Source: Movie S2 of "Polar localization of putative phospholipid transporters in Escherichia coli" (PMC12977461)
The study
The authors examine three large AsmA-superfamily proteins, YhdP, TamB and YdbH, which span the cell envelope and are proposed to carry phospholipids to the outer membrane. They look for binding partners and for where each protein sits in the cell.

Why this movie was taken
It is one of a set of time-lapses, one per tagged protein, following the signal in living cells. By its caption it shows otherwise wild-type E. coli MG1655 carrying a plasmid (pET23/42) that expresses TamB with superfolder GFP at its N-terminus at low level. Cells are on an LB agarose pad under a confocal microscope (100x). Left panel: green fluorescence, reporting sfGFP-TamB. Right panel: grey image of the same field, apparently transmitted light. Frames are 2 min apart and bleach-corrected. The legend states 110 min, but the file has 42 frames (about 82 min), so the exact duration, and to some extent the match to this legend, is uncertain. No clock or scale bar is visible in the frames seen.

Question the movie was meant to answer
Where in the cell is the sfGFP-TamB signal, and does its distribution change over time as cells grow and divide?

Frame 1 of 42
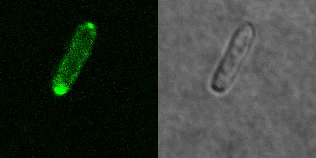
A single E. coli rod is being followed as it builds its envelope: an inner membrane, a periplasm with a thin peptidoglycan wall, and an outer membrane that must expand as the cell grows. Phospholipids are made at the inner membrane, so they have to cross the watery periplasm. From other work, TamB is anchored in the inner membrane by its N-terminus and reaches across as a long, hydrophobic-lined groove, meeting TamA in the outer membrane; YhdP and YdbH are partly redundant with it. Because sfGFP is on the N-terminus, it should sit on the cytoplasmic side and report the inner-membrane end of TamB. The experiment asks whether TamB works all around the envelope or at particular sites, such as poles or the division septum.

At the start, the cell shows no clear constriction. sfGFP-TamB is spread weakly along the body, slightly stronger along the edges, as expected for a membrane protein. Much more is concentrated in a cap at one pole, with a smaller focus at the other. The brighter pole may be the older one, but its history is unknown. The cap could be real polar retention or aggregated fusion protein, and the transmitted image, darker at that pole, does not decide between them.

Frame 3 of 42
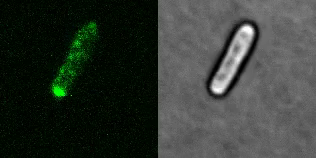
The cell holds its main pool of sfGFP-TamB at the same pole for these 4 min, so the cap is stable rather than a brief accumulation. Free inner-membrane proteins usually diffuse across a cell this size within seconds to minutes, so a lasting cap implies that TamB is retained there, or that the fusion has aggregated; persistence alone fits both. Along the body, sfGFP-TamB changes from an edge-weighted outline to scattered patches, and the focus at the opposite pole weakens. The focal plane shifted over the same interval, as the reversed transmitted contrast shows, so the confocal section may now graze the membrane surface, and I would not call this redistribution.

The darker polar patch in the earlier transmitted image has gone with refocusing, so it should not be read as material at the cap. Several darker regions along the cell axis are possibly nucleoid lobes, which would fit a cell with segregating chromosomes. No division constriction is clear, and growth is too small to separate from the focus change.

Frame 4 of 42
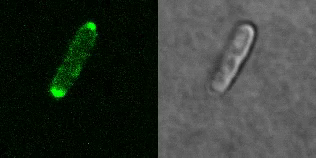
The cell has sfGFP-TamB concentrated at both poles, with the larger pool still at the pole that held the cap from the start. The focus at the opposite pole, faint 2 min ago, is bright again, while the body returns to a weak, partly edge-weighted outline. Focus has shifted again, as the altered transmitted contrast shows, so the confocal section probably passes through that second focus once more. This supports reading its earlier dimming as a focus effect rather than loss of protein. The first cap does not fade as the second brightens, which gives no sign of TamB shuttling between poles, although 2 min sampling could miss fast exchange.

Two polar pools could mean retention by something poles share, such as membrane curvature or lipid composition, but aggregates pushed out of the nucleoid-filled centre can also settle at both ends. The cell shows at most a slight bend along one side near its middle, with no sfGFP-TamB band there, so division is not yet evident.

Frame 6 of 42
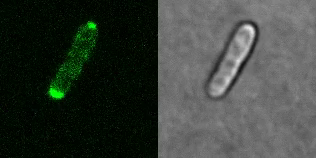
The cell is lengthening while sfGFP-TamB stays at both poles. The two polar foci are about 3% further apart than 4 min ago and nearly 10% further apart than at the start, a small but steady gain that is plausible for growth on LB. In E. coli, new wall is inserted along the cylinder while the polar wall is largely inert, so polar material would simply be carried outward with the tips. The larger pool stays at its original pole and the smaller focus persists opposite, which strengthens the view that its earlier dimming was a focus effect. Stable unequal pools still fit either retained TamB or aggregates.

Along the body, sfGFP-TamB remains weak and grainy. The cell outline, now in sharper focus, keeps a shallow bend on one side near the middle, but no matched two-sided constriction is clear and no sfGFP-TamB band marks midcell. The dark axial patches change between frames, so they are weak evidence for nucleoid lobes.

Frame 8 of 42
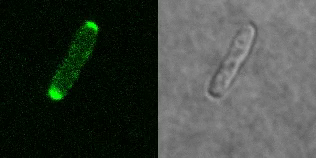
The cell is building up its second polar pool while TamB along the body fades. The smaller pool is now about a third brighter than at the start, when focus was similar, and it looks like a crescent following the curve of the pole rather than a compact spot. Over the same time the body signal between the poles has dropped by about 30%, more than dilution by this much growth would give. Bleach correction rescales the whole image, so it should not by itself raise one pole against the body. Net accumulation of TamB at that pole, from the body or from new synthesis, is therefore plausible, although a small tilt could contribute.

A crescent is what protein spread along the polar inner membrane would give, so it leans slightly toward membrane retention over a single dense aggregate. The larger pool looks rounder, as an aggregate could, and is too bright to show a change. A small side focus near the smaller pool lasts only one frame, so it is not evidence of TamB moving to the pole.

The pools are about 1% further apart over these 4 min and the earlier gain is kept, so elongation continues slowly. The side of the cell still dips gently near the middle, but sfGFP-TamB forms no band there, and division is not evident.

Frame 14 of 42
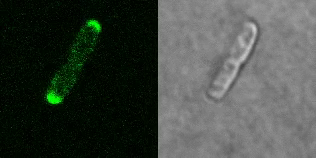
The cell now seems to be starting division: a notch on one side near the middle sharpens over these 12 min, and by the end the faint sfGFP-TamB outline also narrows there from both sides. The earlier one-sided dip was probably an early sign of this constriction, though focus changes blur its exact onset. In E. coli, an FtsZ-organised machinery builds septal wall at midcell while the envelope folds inward. sfGFP-TamB forms no band at this waist, so this early stage shows no detectable recruitment.

The cell has also lengthened, with its polar pools about 9% further apart. This supports real but slow growth for LB, and both pools stay at the tips. TamB along the body keeps fading, to a little over half its starting level, while the two polar pools hold their brightness. TamB is thus becoming more polar in relative terms; polar retention with little new TamB reaching the body would do this, and dilution by growth explains only part of it.

The smaller pool remains a curved crescent through repeated focus changes, strengthening the case for membrane-associated TamB there. The larger pool sometimes looks cap-like too, but is too bright to resolve, and aggregates flattened against the pole remain possible.

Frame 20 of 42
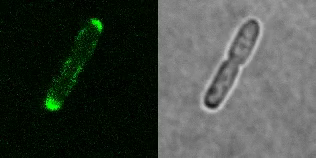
The cell is advancing through division while still elongating. Its polar sfGFP-TamB pools move about 9% further apart over these 12 min, and the waist becomes clearly two-sided, its opposite notches persisting through several focus changes. The FtsZ-guided machinery is presumably drawing the envelope inward, but the frames do not show whether the two cytoplasms have separated.

A small sfGFP-TamB focus appears beside one notch at 30 min, on the side of the larger pool and three to four times brighter than the body. It stays close to that spot for about 6 min, then becomes part of a patchy outline along both edges, with a weaker spot now on the opposite edge. This is the first hint of TamB near the division site, following soon after the two-sided narrowing, but it does not form a band across the waist. It could be early septal enrichment, a slow membrane cluster, or a small aggregate.

Both polar pools persist. The larger one intermittently extends along the adjoining side wall, at times as a separate side focus, suggesting that at least part of it follows the membrane, although its dense core could still contain aggregate.

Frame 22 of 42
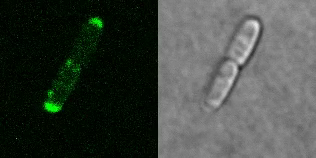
The cell is now far into division: by the second frame of this 4 min interval, the half carrying the larger polar pool has a rounded end facing its sister, and the outline pinches tightly between them. New polar envelope is probably being shaped there, with inner membrane, wall and outer membrane folding in together. The transmitted contrast reverses with focus, so this does not prove that the cytoplasms have separated.

sfGFP-TamB now forms two clear foci on opposite edges beside the waist, both in that same half. They persist in the next frame, one weaker, and the waist is about twice as bright as the body. A ring of membrane protein cut by a confocal section would look like this, so enrichment at the forming pole is more plausible, but no band crosses the septum and the sister half shows no equivalent. Separate clusters therefore remain possible.

Both old-end pools persist. A side focus stands out beside the larger one in the last frame, on the same side wall where that pool extended earlier, so it is more likely a recurring membrane patch than a flicker.

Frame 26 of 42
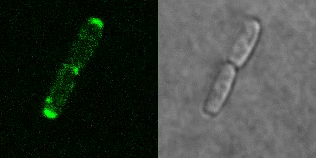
The two halves are now close to becoming separate daughters: a dark boundary runs across the whole waist, and each half has its own end facing the other. Septal wall and membranes have probably nearly closed, though this does not show whether the cytoplasms are sealed or the outer membranes split. Elongation continues, with the old-pole pools about 7% further apart in 8 min.

sfGFP-TamB now supports the ring idea better. The paired foci blur into a patchy outline midway, then a faint, uneven band spans the waist in the last two frames, ending with a bright spot at one edge. Two inner membranes pressed together at a septum would raise any membrane protein's signal there, so this need not mean recruitment. The bright spot could be a cluster or small aggregate.

The side focus near the larger pool recurs on the same side wall, at one point as a strip joined to the cap. That supports a membrane-associated patch. Both old-pole pools persist.

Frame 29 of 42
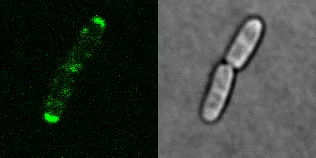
The two daughters are finishing their new poles while still growing: each has a blunt end facing the other, with deep notches on both sides of the junction, and the old-pole pools move about 5% further apart in 6 min. The dark line I read as a boundary across the whole waist depends on focus: now only the notches are dark, with a lighter zone between, so final separation remains unproven.

sfGFP-TamB stays at the junction but changes form. The band with a bright edge spot persists for 2 min, then the spot weakens and a diffuse patch lies across the waist. Focus shifted as this happened, so the section may graze the septal membranes rather than show inward movement. Enrichment there is now more secure, though stacked membranes could still explain it.

The side focus beside the larger pool is lost, while a similar one appears near the smaller pool, so such clusters are not confined to one daughter. Both old-pole caps persist. Two darker patches per daughter may be segregating nucleoids.

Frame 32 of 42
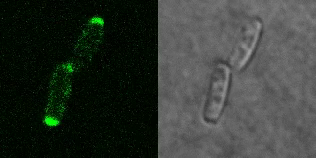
The two daughters now look like separate compartments, each with its own sfGFP-TamB outline and a narrow dim gap between them. Their new ends sit side by side rather than squarely end to end, an offset already present 6 min ago. Wall-splitting amidases have probably opened much of the septum, but the ends still touch or nearly touch, and the weak transmitted contrast cannot prove full separation.

The junctional sfGFP-TamB goes mainly to one side. The diffuse patch gives way to a compact spot, then to a spot with a faint arc along the new pole of the daughter carrying the larger old-pole pool; her sister's new end stays dim. Stacked septal membranes should be shared about equally, so they do not readily explain this spot. A cluster retained at one new pole, or a small aggregate, fits better, although a tilted focal plane could exaggerate the asymmetry.

Both old-pole caps persist, about 3% further apart, while the side focus near the smaller one fades.

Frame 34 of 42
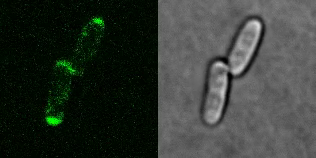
The daughters now show sfGFP-TamB along much of the surface where they divided. The compact spot broadens into a patch after 2 min, then becomes a bright arc. Its outer part follows the rounded new pole of the daughter with the larger old-pole pool; its inner part lies along the contact, where the membranes of the two daughters are not resolved, and a faint tail reaches around the sister's new end. Transmitted contrast is similar in the last two frames, so a large focus shift is a less likely cause of the final change, though a small one could still reveal more of a curved patch. The arc makes a single cluster or small aggregate less likely: protein spread along polar inner membrane fits better. It resembles the old-pole crescents, so new poles may retain TamB as they form. The sister's free new end remains much dimmer, but part of the contact signal could be hers.

The daughters are still in contact: a narrow light bridge lies between two dark notches, so full separation is not shown. The spacing between old-pole pools has stopped rising; the new ends no longer meet end to end, so this spacing now says little about growth. Both old-pole pools persist, and a weak side focus reappears near the smaller one.

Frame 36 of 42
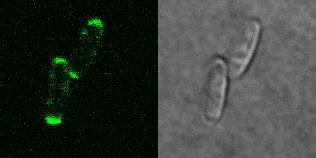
Each daughter now appears to carry sfGFP-TamB at both of its poles, recreating the mother's two-pole pattern. The continuous arc thins and breaks within 2 min while transmitted contrast stays similar. One part remains as a cap on the new pole of the daughter with the larger old-pole pool; the other lies where her sister's new end meets her and is probably the sister's own new-pole pool. Both brighten and sharpen in the last frame. Focus shifts then, which could contribute, but the junctional signal had already risen by about a fifth before that shift, so some net gain is plausible.

Septal TamB partitioned between both new poles explains the pattern better than retention by one. The cap on the first daughter now covers membrane that no longer faces her sister, so two stacked membranes cannot account for its brightness. An aggregate at the contact remains possible, since the two membranes there are not resolved.

A narrow contact persists after 2 min, and the later defocus hides whether it has broken. The old-pole caps persist, while their spacing falls by about 2% as the new ends shift alongside each other, so the fall need not mean that growth has stopped.

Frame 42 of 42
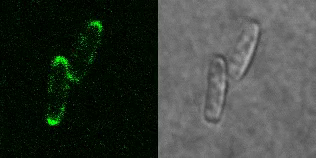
The daughters now behave as two independently bounded cells, growing past each other. In several focal settings each has its own complete outline, so separation is probably finished, although they still touch. Each is slightly longer, with its two polar pools about 3% further apart than 12 min ago, and the sister's new end slides a little further along the other's flank, which is why the spacing between old poles does not rise.

sfGFP-TamB at the contact spreads from a compact patch into a thin curve. It runs from the broad new-pole cap of the daughter with the larger pool, along the touching walls, and faintly around the sister's new end. This favours membrane-associated TamB inherited from the septum over an aggregate there.

The balance between poles shifts. The largest old-pole cap loses more than a quarter of its signal, while the new-pole cap of the same daughter gains about a fifth, so that her two poles are nearly equal by the end. The old cap may be exchanging TamB with the rest of the membrane, but dilution, local bleaching or a small tilt could contribute. The side walls stay faint, at around a quarter of the mother's starting level, so most TamB in view now sits at poles. Overall, the movie shows persistent polar enrichment with late septal accumulation passed to new poles; it does not show whether TamB transports lipids there.

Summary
E. coli makes phospholipids at its inner membrane and must move them across the periplasm to expand its outer membrane. TamB is proposed to help as an envelope-spanning bridge, and sfGFP-TamB should report its inner-membrane end. One cell was followed. From 0 min it held a large polar cap, a smaller opposite focus and a weak body outline. Over the next 26 min the body signal fell to a little over half, while the smaller pole brightened by nearly half and the large cap held. By about 26 min constriction was becoming apparent at midcell with no local TamB enrichment. A focus appeared beside the waist at 30 min, clear paired foci at about 40 min, and an uneven septal band at 48–50 min. The old-pole pools moved nearly 60% further apart by 62 min as the cell elongated and divided. From 62 to 70 min, junctional TamB changed from a spot to an arc and then to pools at the new ends. By 82 min the daughters were growing past each other, probably separated, with TamB mainly at old and new poles and faint side walls. Repeated focus shifts make the exact timings uncertain.

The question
Largely answered for this one lineage. sfGFP-TamB is in the cell periphery, strongly enriched at poles (frames 1, 6), and its distribution changes in two ways. It becomes more polar as the side walls fade (frames 1–14 and later). It also follows division: it appears beside the waist once constriction is under way (frames 16–22), forms an uneven band (frames 25–27), and ends mainly at new poles (frames 36–42). Old-pole enrichment persists throughout, although the larger cap weakens late. The paper's sfGFP-DedD movie, a division protein, shows no comparable polar caps and loses its midcell band after division, so polar retention is not a general effect of the tag or of imaging at cell ends. The sfGFP-YdbH movie shows the same pattern as here: both poles, late midcell, then new poles. Doubled membranes could explain part of the septal band, but not the cap left on an exposed new pole.

The movie does not resolve inner from outer membrane, rule out aggregation at old poles, or measure lipid transport, and the plasmid-expressed fusion is probably alongside native TamB. The protein's identity needs checking: this file spans about 82 min, which fits the 80 min legend given for sfGFP-YhdP, whereas the file labelled YhdP spans about 106 min, which fits the 110 min given for TamB. The two files may have been exchanged, in which case these observations would describe YhdP; the pictures alone cannot decide.

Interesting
1. The daughter with the larger old-pole cap also has the brighter new pole (frames 40–42). Septal TamB may be inherited unequally, or focal tilt may exaggerate the difference. Low to moderate confidence; test with z-stacks, a uniform membrane marker and many lineages of known pole age.

2. TamB on the side walls falls well beyond dilution by growth, while the smaller pole and then the new poles gain signal; later the largest old-pole cap drops by about a third as the junctional and new-pole signal rises by more than half (frames 32–42). Poles and septum may capture TamB from a mobile pool, which would argue against wholly inert aggregates. Moderate confidence in the shift, since bleach correction rescales the whole image, but low confidence in the cause; test by photobleaching or photoconverting the wall or one pole, and check fusion integrity and function.

3. TamB enrichment begins about 4 min after the waist narrows from both sides, and about 10 min after the first notch on one side. In the DedD movie, by contrast, paired foci form at midcell before a clear constriction. TamB may follow septal membrane or envelope remodelling rather than early divisome assembly. In other work the outer-membrane protein Pal also gathers at the septum late and stays at the new pole (PMC11559426), so a shared cue is possible. Moderate confidence in the order, low in the cause; test with FtsZ and late-divisome markers, division inhibitors, cardiolipin-deficient cells and Tol-Pal mutants.

